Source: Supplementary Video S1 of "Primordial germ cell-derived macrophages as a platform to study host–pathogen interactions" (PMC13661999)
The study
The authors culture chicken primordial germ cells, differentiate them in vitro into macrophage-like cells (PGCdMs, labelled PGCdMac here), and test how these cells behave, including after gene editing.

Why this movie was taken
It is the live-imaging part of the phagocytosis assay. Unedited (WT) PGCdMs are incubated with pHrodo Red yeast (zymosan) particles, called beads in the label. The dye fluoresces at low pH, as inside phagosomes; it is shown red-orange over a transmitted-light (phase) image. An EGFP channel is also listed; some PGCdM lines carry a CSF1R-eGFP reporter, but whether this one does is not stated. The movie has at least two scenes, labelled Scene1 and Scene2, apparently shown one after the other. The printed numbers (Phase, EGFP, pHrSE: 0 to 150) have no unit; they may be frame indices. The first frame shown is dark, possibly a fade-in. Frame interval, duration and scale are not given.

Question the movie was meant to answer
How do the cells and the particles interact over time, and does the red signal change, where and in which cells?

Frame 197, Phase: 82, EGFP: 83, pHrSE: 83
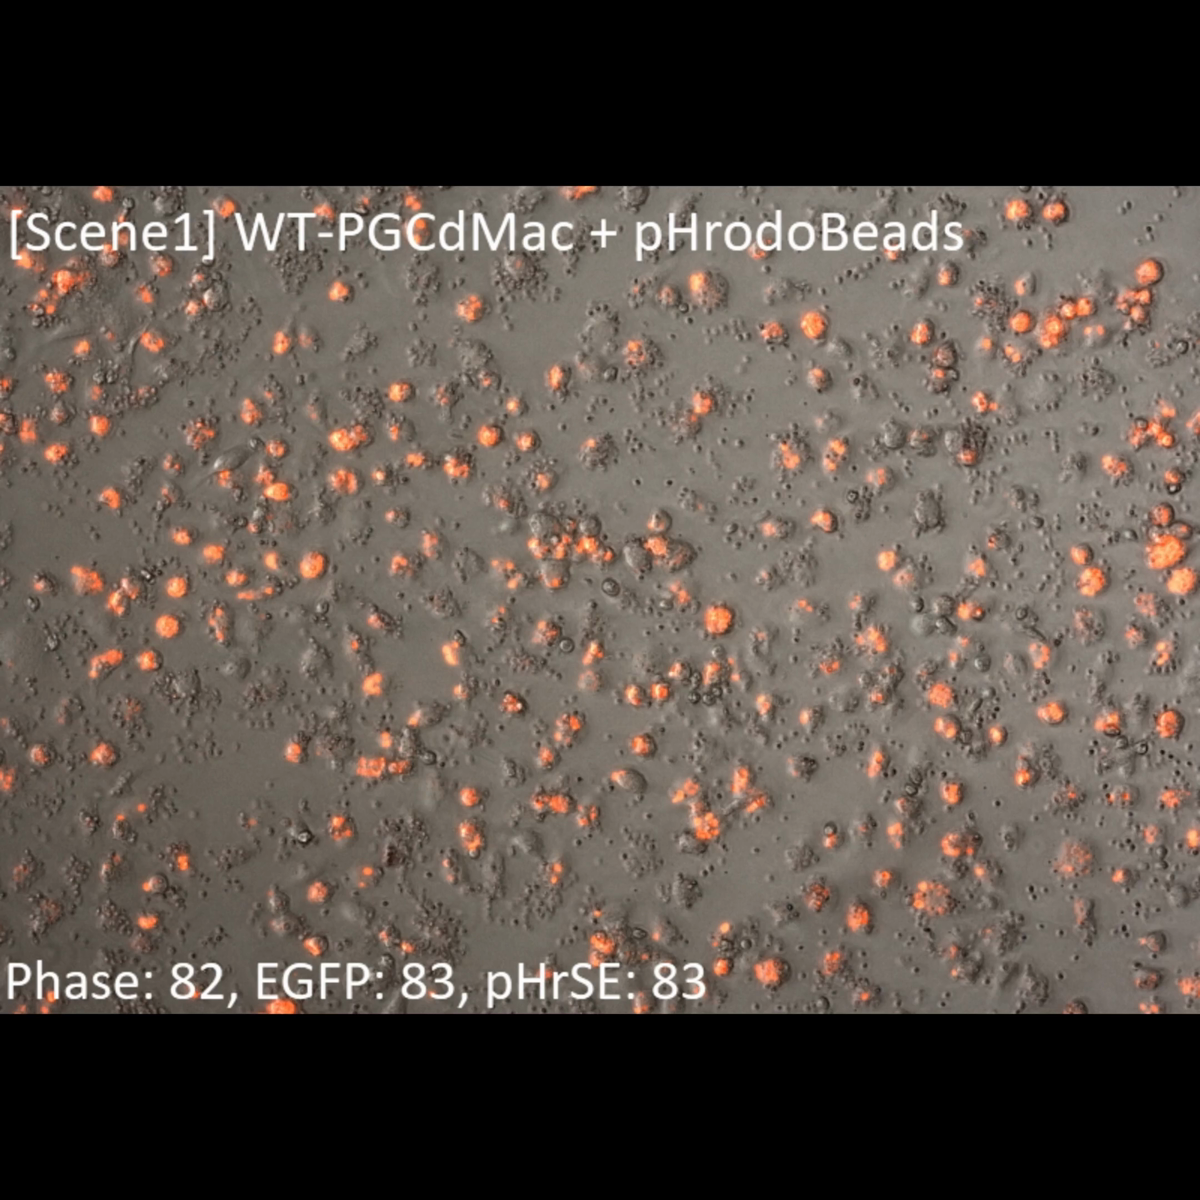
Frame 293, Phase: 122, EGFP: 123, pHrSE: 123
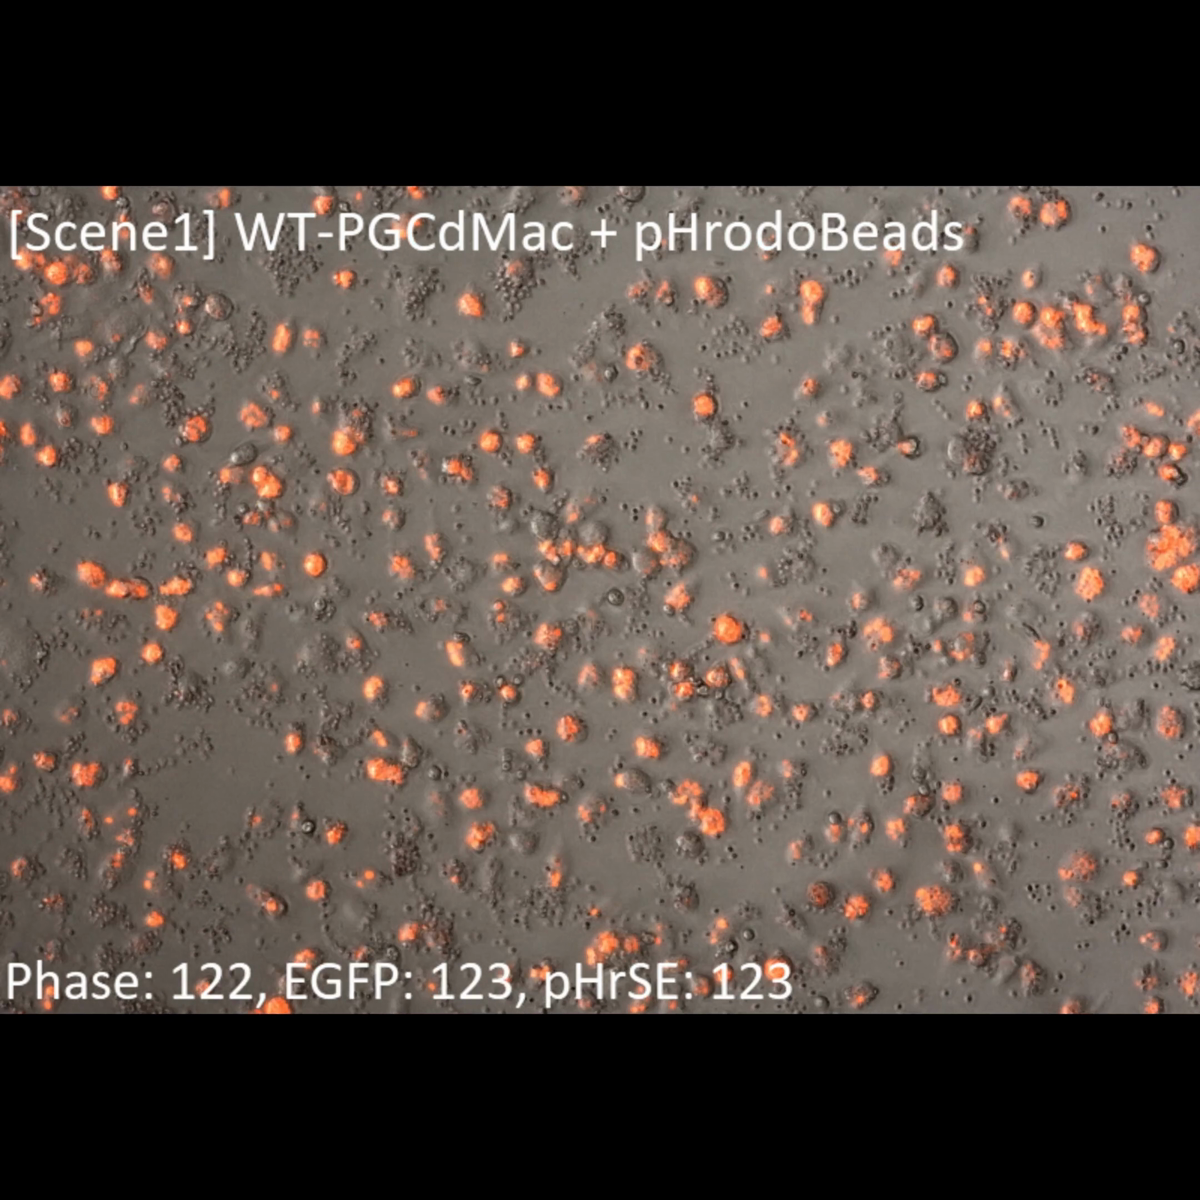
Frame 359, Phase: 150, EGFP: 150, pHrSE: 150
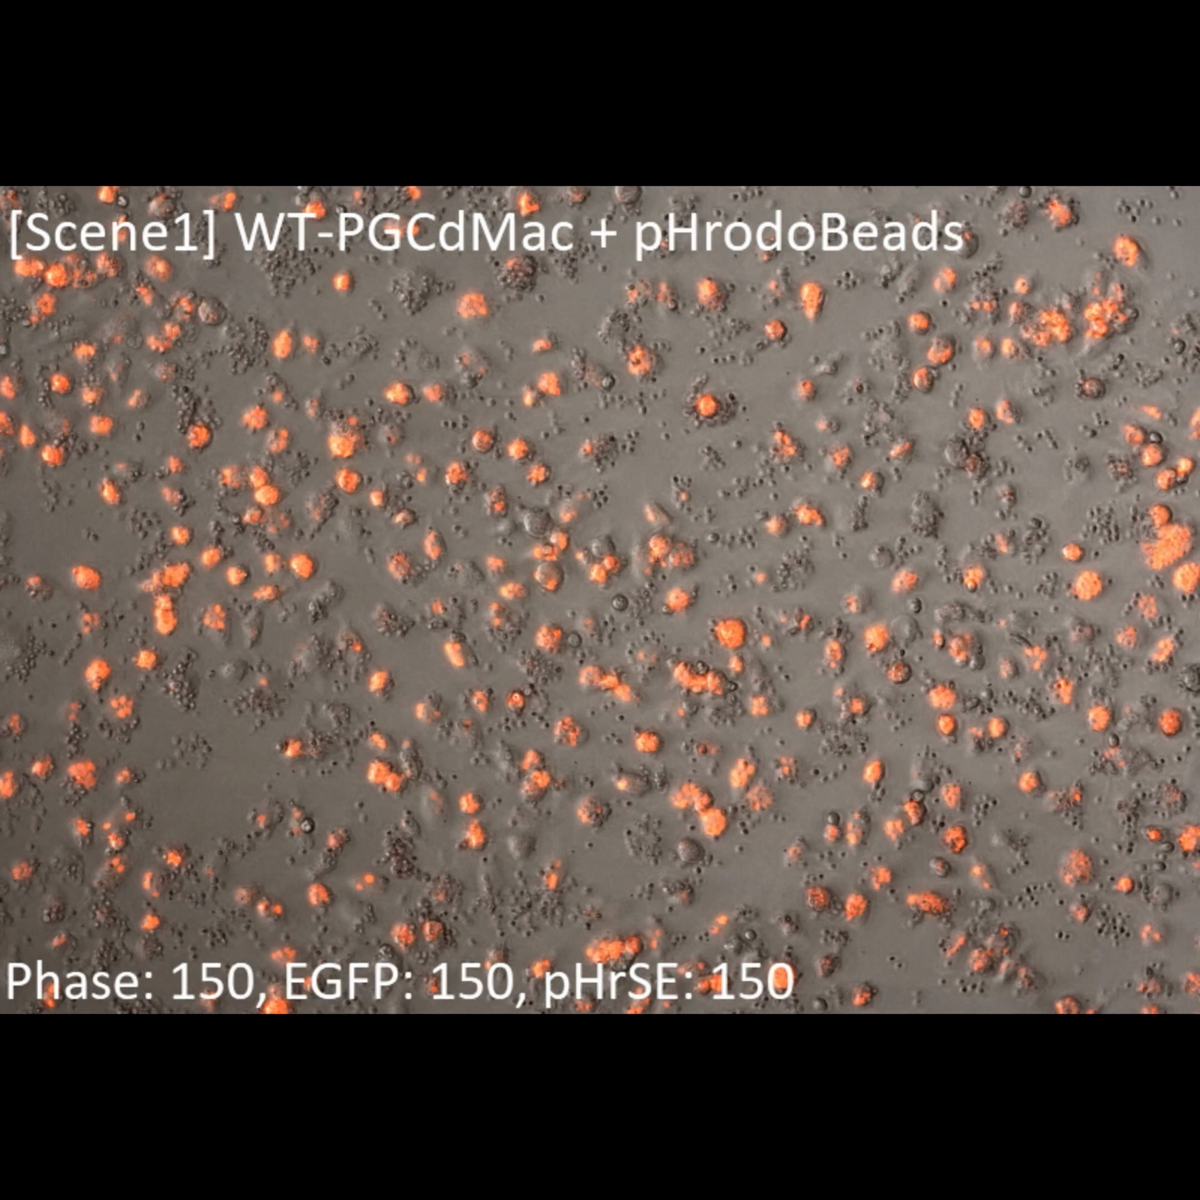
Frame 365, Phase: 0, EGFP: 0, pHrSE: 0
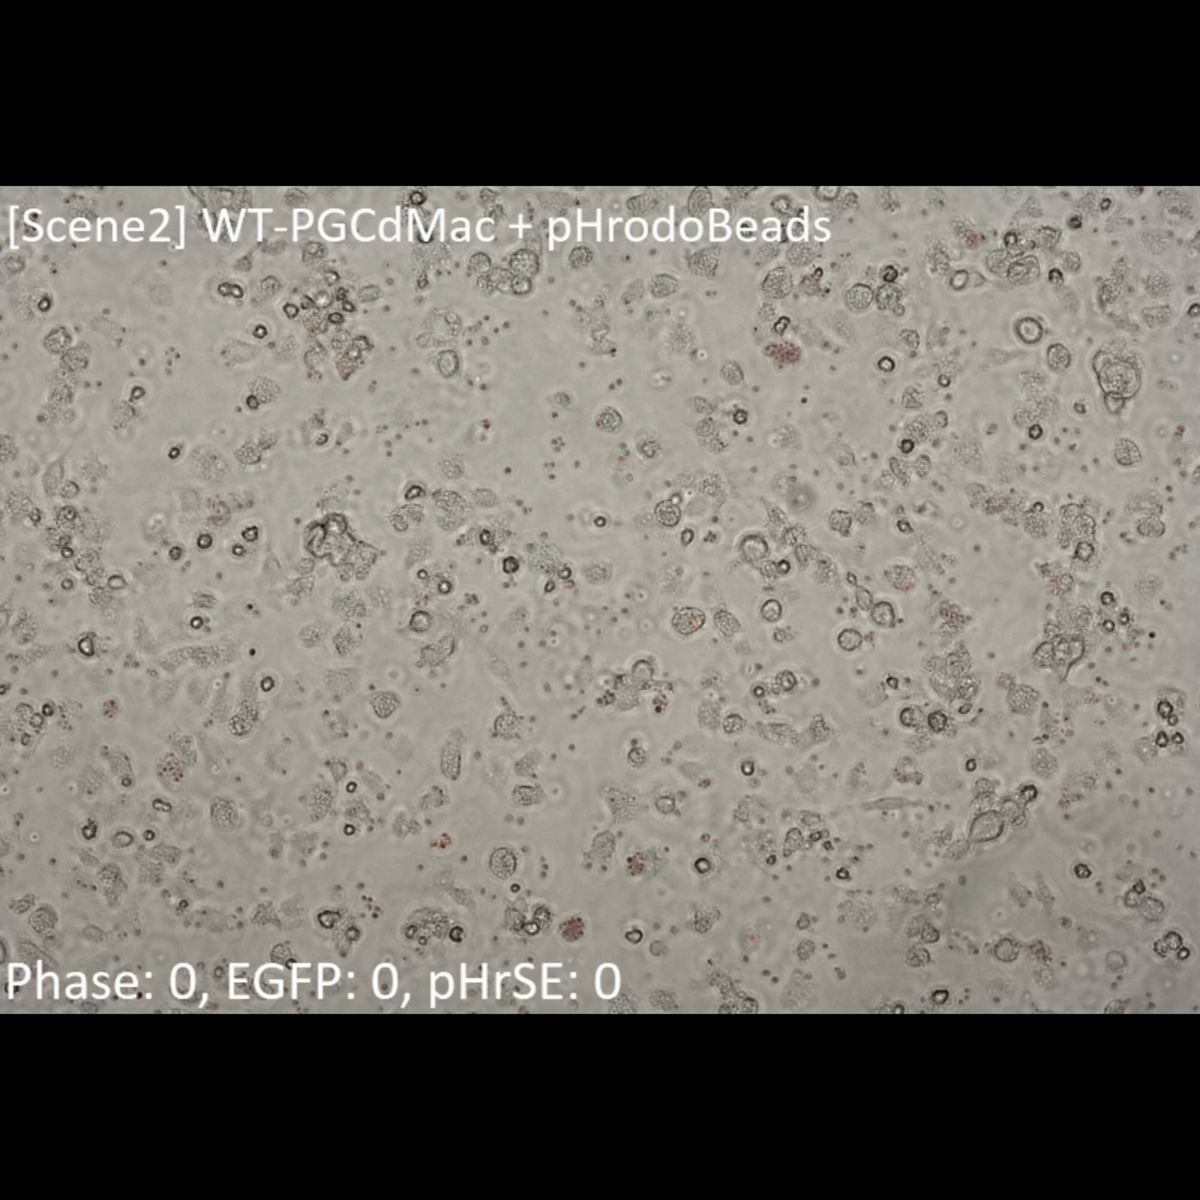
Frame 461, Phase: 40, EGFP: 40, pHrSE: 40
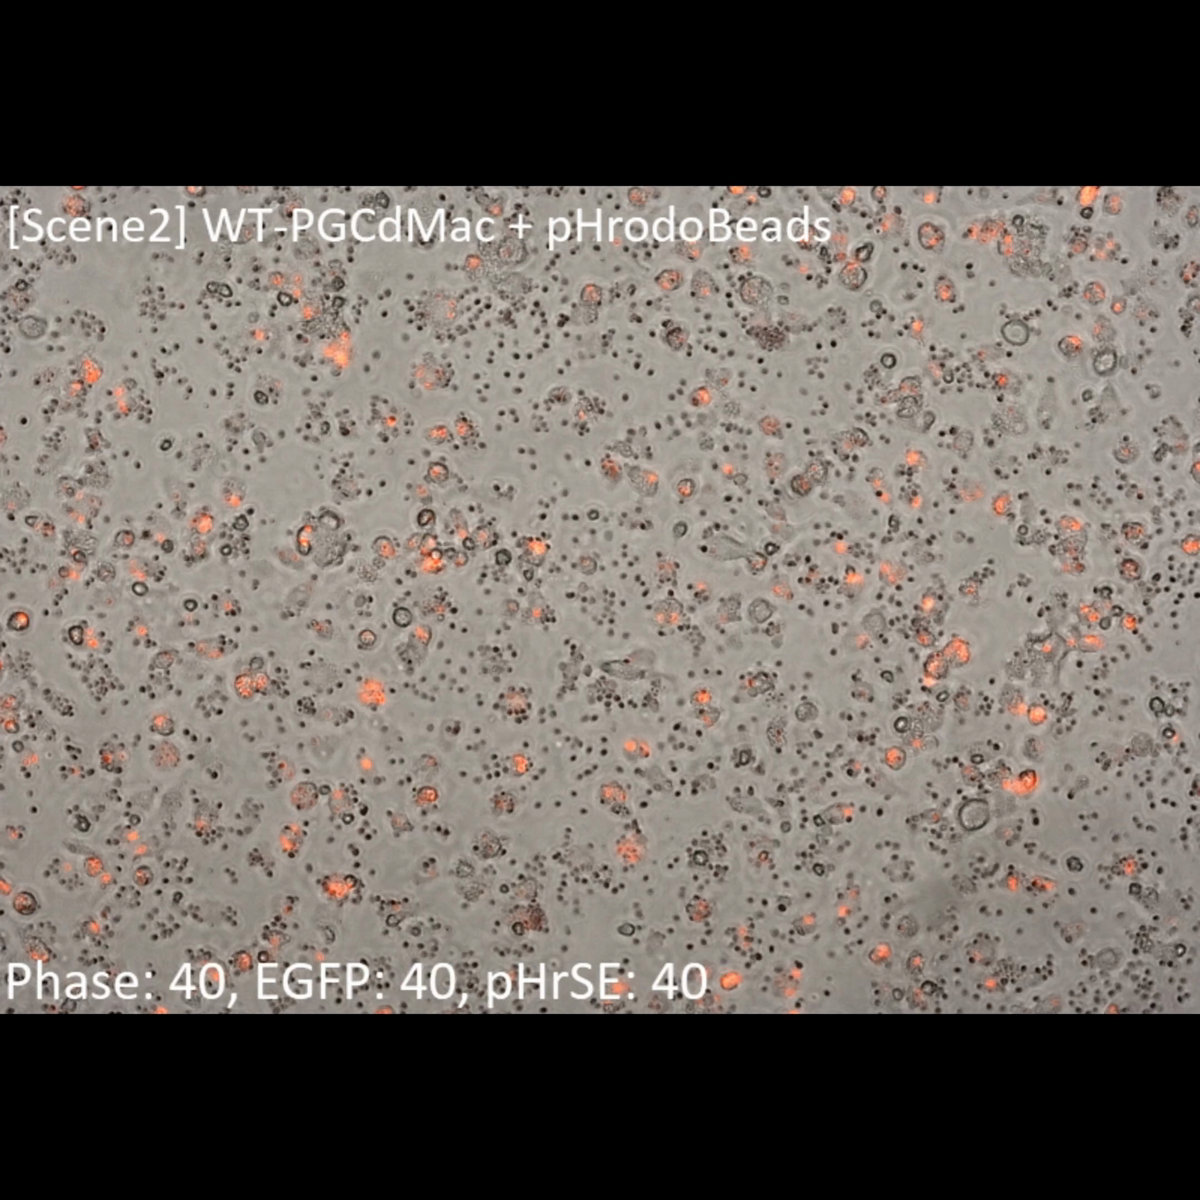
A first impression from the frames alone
A full cell wears a collar of particles that stay unlit. Seen in frames: from about count 102 a dense dim clump touches this loaded cell, and by about 138 it wraps part of its border. The cell is bright and compact, yet the collar stays dim to 150. With the ringed upper-middle cell, this would make two cases. Inference: binding may continue after internalisation has stopped (saturated membrane supply or cup closure), or the collar may be held by a neighbour, debris or released DNA. If it recurs, slowing of the total signal could come from a block between binding and engulfment, not from lack of contact with prey.

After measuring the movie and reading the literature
A neighbour's particle clump beside a loaded cell
The dark particles beside one very full chicken macrophage came mainly from a clump that a neighbouring cell had been holding and then left there, so this one case does not show that full cells keep binding particles they can no longer swallow.

The tests that would settle the cause cannot be run on this movie: there is no stain for outside particles, no actin label, no DNase, no death dye and no z-section. What follows concerns one cell.

The collar is there. A very bright Scene1 cell near (198,432) is met at count 102.5 by a dense string of unlit particles that stays to count 150 in about twenty independent images. The string's red excess stays within about 2 grey levels of background. It is a one-sided clump with a few rim particles more than a closed ring.

The cell was not full when the clump came. Its signal rose from about 38k to 48k over the next 20 counts and then stayed flat as it rounded up; a less saturated measure also slows. A limit on uptake after count 125 is possible, but tight packing or particles tied to each other would look the same.

The clump had an earlier owner. By eye, an unlit cluster present in frame 5 joins a small, weakly lit neighbour, stays with it, and is left behind as that cell draws back at counts 95-105, just as it meets the bright cell. An automatic tracker agreed to count 72.5 and then lost it, so identity between 75 and 90 rests on the eye. That the neighbour held a dim clump just before contact does not depend on this gap.

Do fuller cells carry more unlit particles? Mean ring density falls slightly with load (rho -0.19, 186 objects; -0.22, 161 objects). A count of objects with six or more spots leans the other way in Scene1 (12 of 62 high against 6 of 62 low). The test is also poor: of the nine bright objects with most spots, only about three had a clump by eye. The general rule is thus neither supported nor excluded.

The finder's second cell has a different history. Its loaded neighbour lost its red at counts 80-85, 25k to 4k, with no gain next door; a dim granular remnant then lies beside it. Death or loss of acidity is inferred.

The passages and legends read in the source paper do not report this; they say beads were internal, not on the surface. Figure images could not be opened. The nearest work, PMC9862770, already shows full macrophages holding beads without engulfing them. What is left is one hand-over between chicken cells, of modest interest. A second, pH-independent dye and a surface stain would test it.

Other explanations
1) Saturated cell binds but cannot engulf. For: plateau with contact from count 125. A stricter count favours it slightly in Scene1: 12 of 62 high-load against 6 of 62 low-load objects had 6 or more ring spots at the end. Against: load rose for 20 counts after contact; mean density does not rise with load; Scene2 shows 6 of 53 high against 9 of 53 low. General rule ~15%; this cell, late, ~40%.
2) Clump held by neighbour or self-adherent. For: checks. Against: tracker failure at count 75. ~70%.
3) Debris of a dead loaded cell. Focal clump was not seen lit: ~5%. Second (ringed) cell at (706,404): its neighbour near (683,425) fell from 25k to 4k red in counts 80-85, pair total 60k to 34k, leaving a dim granular remnant. Death or loss of acidity there is inferred, ~75%.
4) DNA mesh: no stain, ~5%.
5) Particles inside a flat, non-acidifying cell: no z-sections, ~15%.
6) Focus, repeated frames or saturation artefact: ~2%; seen in ~20 independent images.
7) Crowding: rings are denser in dim spots than background (4.53 low-load, 3.73 high-load, 3.17 background per 1000 px), though part of this is cell edges.
Rivals 1 and 2 can both hold, so figures do not add to 100%.

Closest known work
Nearest, PMC9862770 (opened): single J774 macrophages fed beads to their maximum hold a further bead without engulfing it for over 30 min. Same: bound, uningested particles on a full cell. Differs: mouse line, coated polystyrene, placed by tweezers; our clump came from a neighbour.
PMC13111440 (opened): macrophages become refractory after a meal; antibody- or complement-coated cells.
PMC5319838 (opened): macrophages die after ingesting Mtb aggregates and others take up the dead cells; relevant to the second cell only, with no re-uptake shown here.
PMC9302974 (opened): yeast exits one macrophage and enters another; live fungus, internal cargo.
PMC7704517 (not opened; abstract): pHrodo zymosan in chicken macrophages.
Left as new: one example of an unlit zymosan clump passing from a chicken macrophage-like cell to a loaded neighbour.

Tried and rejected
Ring density as proof against saturation: demoted, because only about 3 of the 9 top-scoring bright objects were true clumps by eye, and the detector fires on cells before particles settle. Ranking the focal collar as top 1-4% by the same counts: not relied on. Automatic tracking of the clump to the end: failed at count 75. Transfer of red from the vanished cell to the ringed one: rejected, pair total fell. Search for abrupt red loss: 24 candidates, 18 viewed; by eye about six clear in Video1, the rest cells moving, fading or partial, and one of two viewed in Video2 whose red partly returned, so not all loss is death. No rate is claimed. Saturation as the sole cause of the plateau: not enough, since green also slows.

